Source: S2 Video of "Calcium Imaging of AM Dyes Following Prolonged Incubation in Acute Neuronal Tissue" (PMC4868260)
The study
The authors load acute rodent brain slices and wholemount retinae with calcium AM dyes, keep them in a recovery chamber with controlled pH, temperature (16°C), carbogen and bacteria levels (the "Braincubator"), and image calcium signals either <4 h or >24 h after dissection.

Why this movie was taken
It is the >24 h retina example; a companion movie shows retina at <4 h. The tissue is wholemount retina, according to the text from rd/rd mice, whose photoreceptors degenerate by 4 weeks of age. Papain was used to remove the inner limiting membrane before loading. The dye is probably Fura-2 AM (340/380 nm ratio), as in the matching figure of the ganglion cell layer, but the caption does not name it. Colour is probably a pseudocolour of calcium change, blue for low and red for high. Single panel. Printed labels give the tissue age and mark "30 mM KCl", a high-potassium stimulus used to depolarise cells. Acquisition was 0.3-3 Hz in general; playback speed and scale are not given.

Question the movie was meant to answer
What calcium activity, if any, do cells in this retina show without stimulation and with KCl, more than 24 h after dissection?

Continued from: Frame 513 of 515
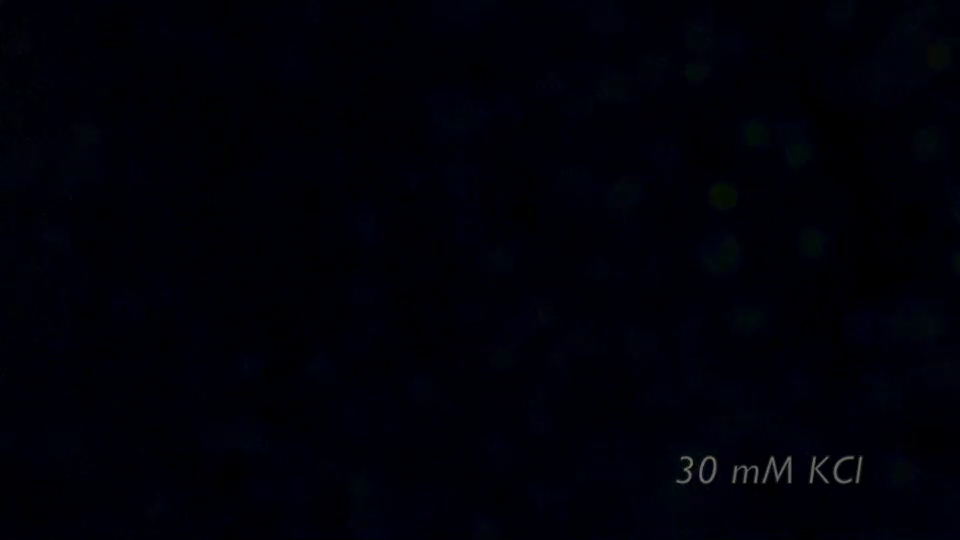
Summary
Retinal neurons hold cytosolic calcium low by pumping it out and storing it; depolarisation opens voltage-gated channels, and calcium climbs until clearance matches entry. No acquisition clock is shown, so times are frame numbers. The opening frames (9) show no events, partly because the video is fading in. By frames 73-137, a few scattered somata raise calcium one after another at low levels; several recover, and at least two rise a second time. Just before KCl the layer is quieter, though a few cells stay slightly raised. Potassium then raises calcium in dozens of somata (195), starting near frame 165, about ten frames before the label appears. By 221 the first responders have levelled off while others still join, and by 285 several slow responders overtake them. Most cells then hold individual plateaus (349-477), probably through slowly inactivating channels balanced by pumps, exchangers and mitochondria, with a minority easing by 477. The image fades out from about 486 and the label from about 505; neither shows calcium recovery. Washout is never shown.

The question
The movie answers partly. After more than 24 h, unstimulated cells show sparse, low, unsynchronised calcium rises, several of which reverse (73 and 137). With KCl, many somata, roughly a hundred by 349 and most of them previously silent, rise and stay raised until the fade. Many cells therefore keep calcium gradients, trapped dye and membranes that respond to depolarisation. The KCl response is clear; the spontaneous activity is clear in only a few cells, and its neuronal origin is inferred. The <4 h companion movie shows the same pattern of sparse unstimulated rises and a widespread potassium response, with somewhat more cells active before KCl. One field of each, with unknown display scaling, cannot show how well function was preserved. Cell types, absolute calcium, the fraction of living cells and recovery after KCl remain unknown.

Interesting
First, at least two profiles darker than their surroundings at 195 appear as strong responders by 349, one after passing through a rimmed stage (221). The rimmed one was not dark at the start but sank below its surroundings by about frame 45, so darkness here does not identify dead or unloaded cells. They could be living cells with delayed entry, or cells losing calcium control. I am fairly sure of the change, unsure of its cause. Washout, a viability dye and confocal nuclear imaging would separate these.

Second, cells drift in opposite directions under the same potassium: between 349 and 477 a soma at the upper edge falls down the scale while one beside the KCl label climbs. The field as a whole hardly moves, so this could reflect different channel inactivation or clearance; tissue tilt is possible, so confidence is moderate. Z-stacks with L-type channel or exchanger blockers would test it.

Third, the large soma is already slightly stronger on one side at 195, and by about 253 that side is far higher, which lasts. An off-centre nucleus, local calcium handling or an overlapping cell could explain this; confidence is low. Nuclear staining and optical sectioning would help.

Fourth, the dark strip twice rises above its surroundings and sinks again, around 124-132 and 215-230, the second time during potassium. It may be a vessel or glial structure with its own calcium signal, or may move locally; confidence in the change is good, in its cause low. Vessel and glial markers would help.

